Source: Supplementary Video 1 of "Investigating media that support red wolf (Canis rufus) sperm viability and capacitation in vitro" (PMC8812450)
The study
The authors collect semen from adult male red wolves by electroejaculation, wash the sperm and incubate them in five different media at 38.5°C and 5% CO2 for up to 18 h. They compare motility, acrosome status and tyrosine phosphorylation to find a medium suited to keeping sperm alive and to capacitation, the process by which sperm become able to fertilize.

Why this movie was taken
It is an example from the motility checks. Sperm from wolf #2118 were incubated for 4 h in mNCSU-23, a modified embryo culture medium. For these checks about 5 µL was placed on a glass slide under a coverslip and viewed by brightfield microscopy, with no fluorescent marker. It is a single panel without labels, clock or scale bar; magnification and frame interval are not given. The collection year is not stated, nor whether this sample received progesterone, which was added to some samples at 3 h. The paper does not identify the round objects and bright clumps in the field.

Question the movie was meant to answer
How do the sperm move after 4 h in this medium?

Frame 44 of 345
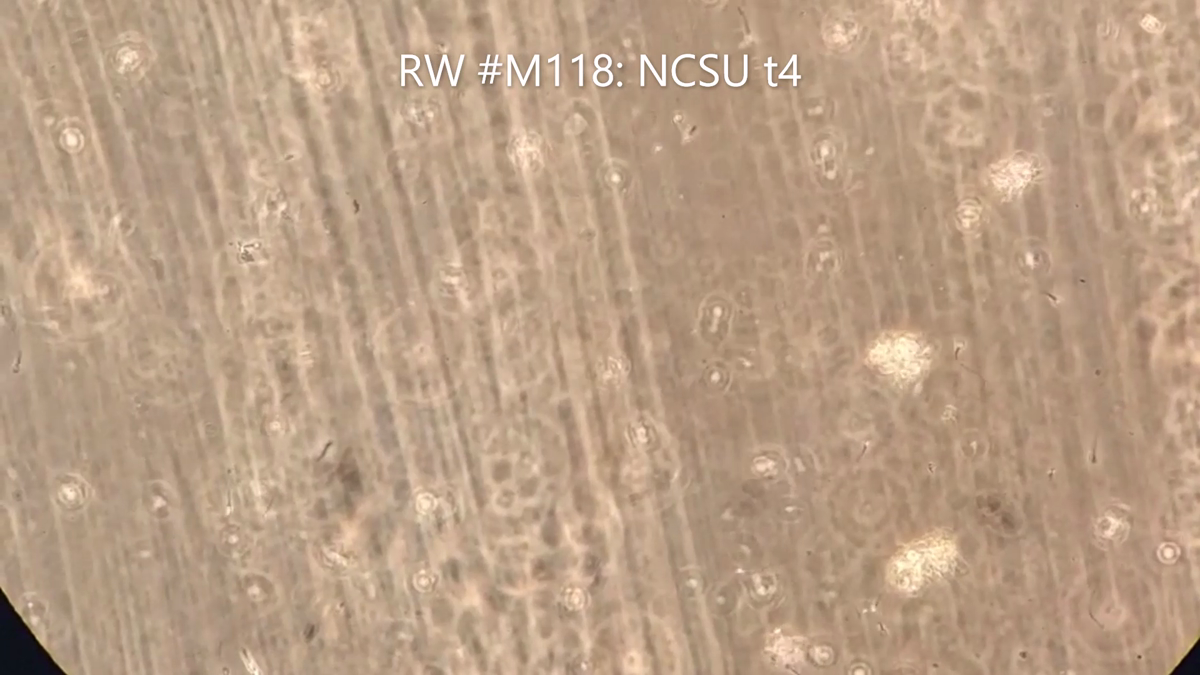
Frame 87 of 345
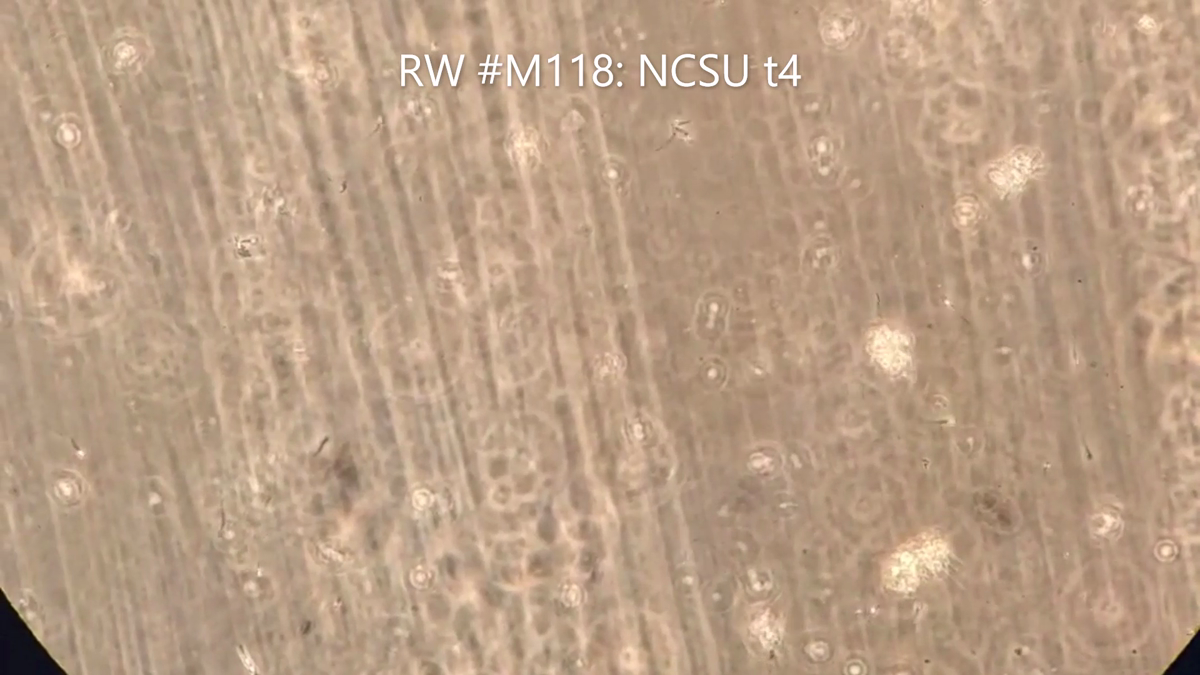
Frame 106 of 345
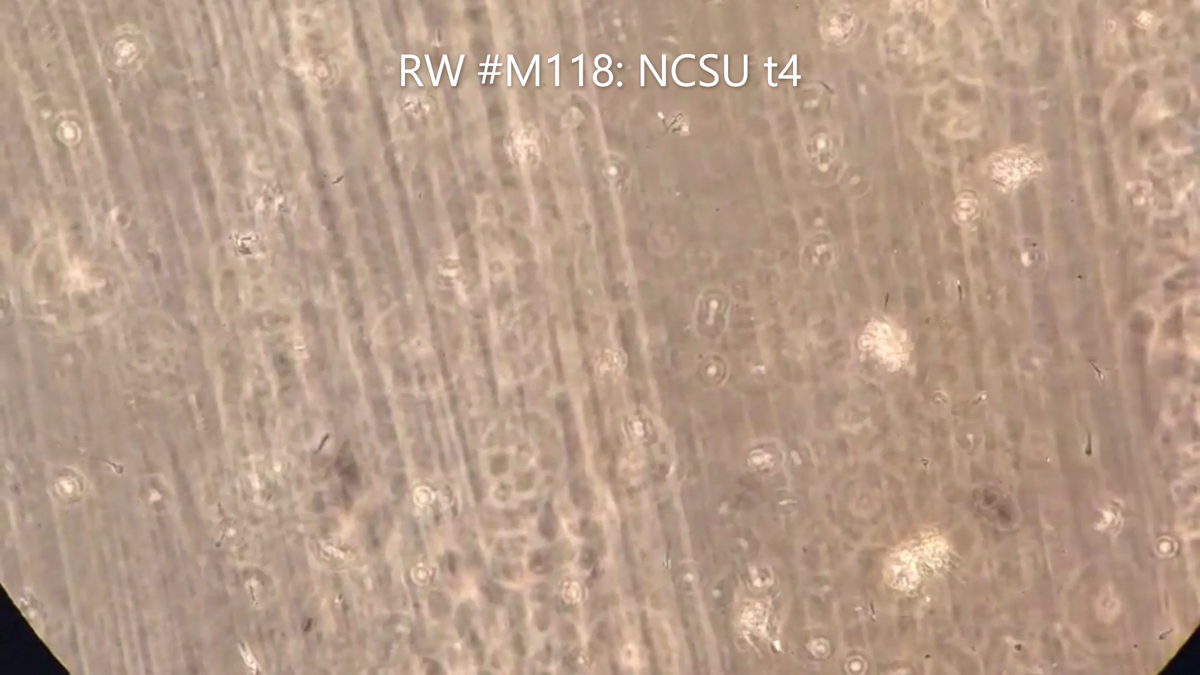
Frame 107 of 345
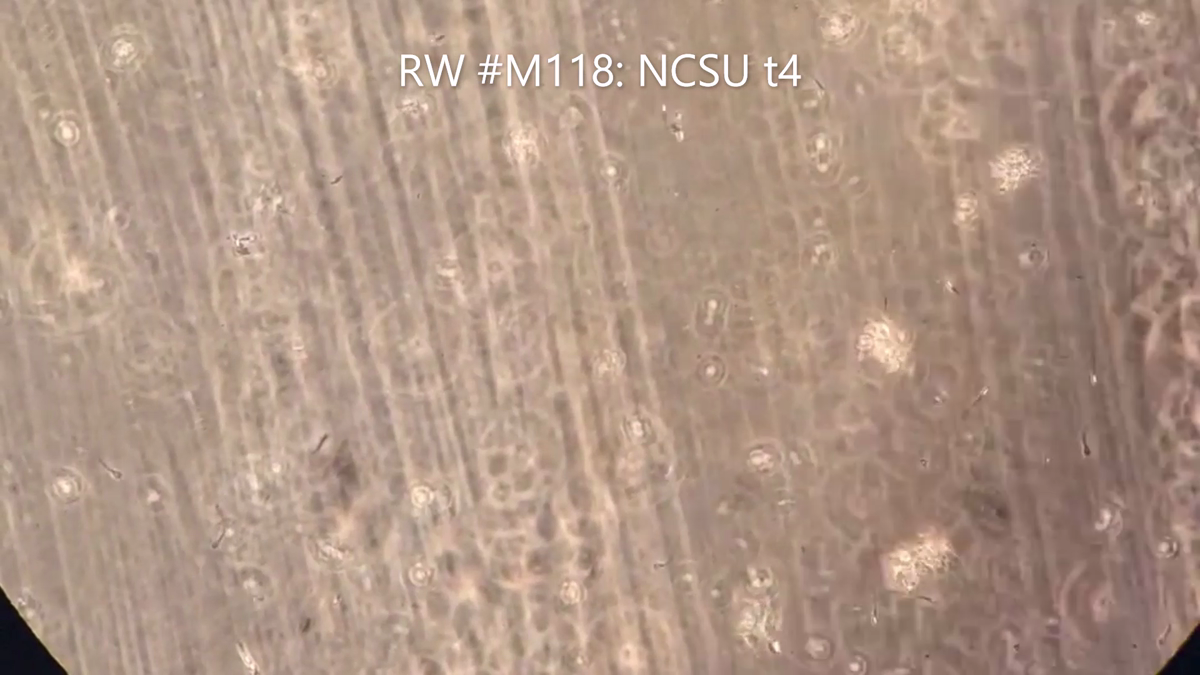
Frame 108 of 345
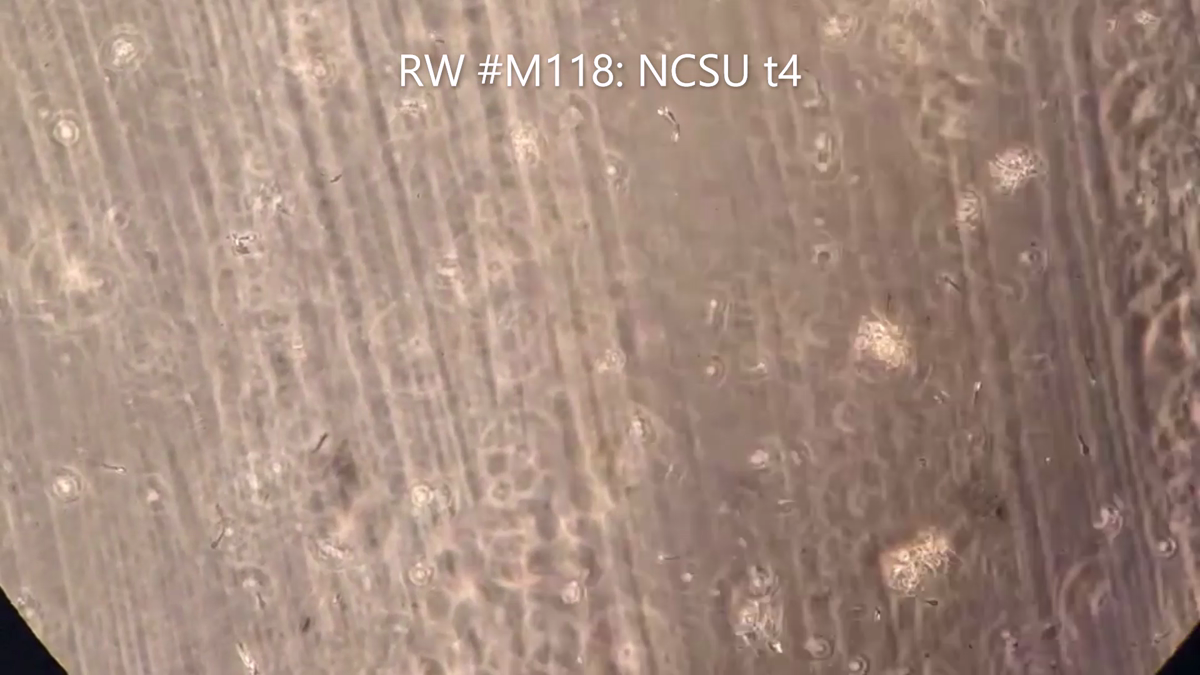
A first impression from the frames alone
In-focus swimmers seem to curve with the same handedness, counterclockwise as viewed. Seen: the sperm that starts below the middle clump heads obliquely right (39-98) and then turns upward (119-166). The one leaving the upper ringed body goes down and right, then bends to nearly rightward (112-166). The late arrival moves inward and then bends downward (282-341). The sperm beside the middle clump bends slightly the same way. Although their headings differ, all these turns are counterclockwise as displayed. Established: rolling sperm near a surface can follow curved paths with a consistent handedness set by the flagellum's chirality and by which surface they follow. Inference: these cells may share a chiral three-dimensional beat near one glass face. That would explain curved progress without hyperactivation and would support rolling independently of the disputed head flashes. Only about four tracks were judged by eye.

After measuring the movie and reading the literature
Wolf sperm curve oppositely in two layers
In one drop of red wolf semen, all 10 measurably curving sperm in sharp focus turned counterclockwise on the screen overall, while 7 of 9 in a blurred second layer turned clockwise, which could mean that they share one built-in twist but swim along opposite glass surfaces.

Three limits come first. The layers cannot be proved to be the slide and the coverslip, because the movie has no focal series, scale or known image orientation. The data are one drop from one wolf. And my first count for the blurred layer was wrong: one hand-joined track combined two cells seen together in frames 48-100. Separated, one is straight and the other turns counterclockwise.

The first reader noticed about four in-focus sperm bending the same way. After removing camera drift and measuring signed curvature against a noise null, 10 of 10 significantly curved in-focus tracks turn counterclockwise overall. The clearest sweeps through 221 degrees of a circle. Three of the reader's four hold; the cell beside the clump is not significantly curved. Not every stretch agrees: one track bends clockwise before turning counterclockwise, and the first leg of another is slightly clockwise.

The reader's decisive test was another focal plane. The movie contains a second population, each head surrounded by a dark ring; this signal separates the two groups without overlap. There, 7 of 9 significantly curved tracks turn clockwise and 2 counterclockwise. Alone, 7 of 9 is compatible with no bias, and one of the seven is weak. The difference between layers is clear: 10/0 against 2/7, p about 0.0007, or 8/0 against 2/5, p about 0.007, for turns of at least 40 degrees. Unedited automatic tracks give 13/0 against 3/9 (p = 0.0001). Both groups share the same regions, so drift or flow cannot explain it.

What is seen is opposite majority handedness in two focal layers. The untested explanation, which I put at about 75%, is a shared chirality of beat or roll at two facing surfaces. Exceptions could be cells lying or rolling differently: in bovine sperm, infrequent rolls reverse the circling direction. The reader's claim that curving supports rolling is not established, because flat slither swimmers also show one-way bias, non-rolling bovine sperm circle, and head brightness has no single rhythm here.

The source paper reports star-spin movement and hyperactivation; in the passages read and in all figures and supplements there are no trajectories or handedness. The nearest known result is one-way slither swimming in bull and human sperm (PMC4667638). What remains new is a canid case with opposite majorities in two layers of one drop. I found no earlier report, but searched only open abstracts. I rate it a new case of a known kind. Filming both faces with known orientation would settle it.

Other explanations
(1) Only the in-focus layer is biased and the blurred one is mixed: not excluded, since 7 of 9 is compatible with even; the between-layer difference (p about 0.0007) then still stands, but strict reversal would not. ~12%.
(2) Non-rolling cells with asymmetric planar beats lying on a preferred side: a variant of shared chirality; could also explain the exceptions, because infrequent rolls flip the circling sense in bovine sperm. ~8% as the whole explanation.
(3) Chance or hand-joined tracks: one join was wrong and has been removed; unedited tracks give 13/0 against 3/9. ~3%.
(4) Drift, flow or camera motion: registered, and neighbours curve both ways; uniform flow cannot bend a cell through 221 degrees. ~1%.
(5) Blurred objects are mirror ghosts: I tested rigid reflections for 63 overlapping pairs. The best fits (5.9-8.2 px rms) are mostly 61-frame overlaps with nearly straight tracks, where a fit is easy; I defined no null, so this is weak evidence against ghosts. Stronger is that B16 (345 frames) has no matching partner in the projection. ~1%.
(6) Hyperactivation: does not by itself predict a difference with depth; may contribute to curvature size.

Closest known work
Nearest: PMC4667638 (passages opened): bull slither swimmers go CCW in >74% and human CW in 56-75% (one of the human values not significant), viewed from below, attributed to flagellar-wave rotation and bend asymmetry; it cites earlier work on near-wall circling direction and rolling direction. Same: circling bias at a surface. Differs: species; no opposite-surface comparison in the passages read. Left as new: a canid case, and opposite majorities in two focal layers of one drop.
Also opened in passages: PMC4031982 (sideways drift of human and bull sperm under flow from beat chirality, no circular tracks at zero shear); PMC8387022 (non-rolling bovine sperm circle, infrequent rolls reverse CW/CCW); PMC13187331 (bull sperm trapped round pillars, 85% CCW); PMC6023239 (CW path chirality in mouse sperm); PMC10729817 (human heads rotate CCW away from walls).
No canid trajectory-handedness paper was found and no slide-to-coverslip reversal, but only open titles and abstracts were searched; older subscription literature was not.

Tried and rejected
The hand-joined track B26+27 was an error and has been withdrawn; it had added a CW count, and correcting it adds a CCW exception. F45b (CCW) is not counted because two cells meet at frames 243-258. Clumps, ringed bodies, slow drifters and a dark orbiting object at about (315, 200) are excluded. Unedited tracks include identity errors, e.g. 13, 25 and 26, so they serve only as a robustness check. The dedicated ring tracker recovered six long blurred paths of the same sense or straightness (16, 27, 34, 47, 48, 50/25), found B30 straight, and gave one extra CCW result, track 56, on a 99 px path (+25 net; the main tracker had it CW or not significant), which I treat as unresolved. Head-flash test: mixed frequencies, several at the filter limit. Ghost test: no null defined.

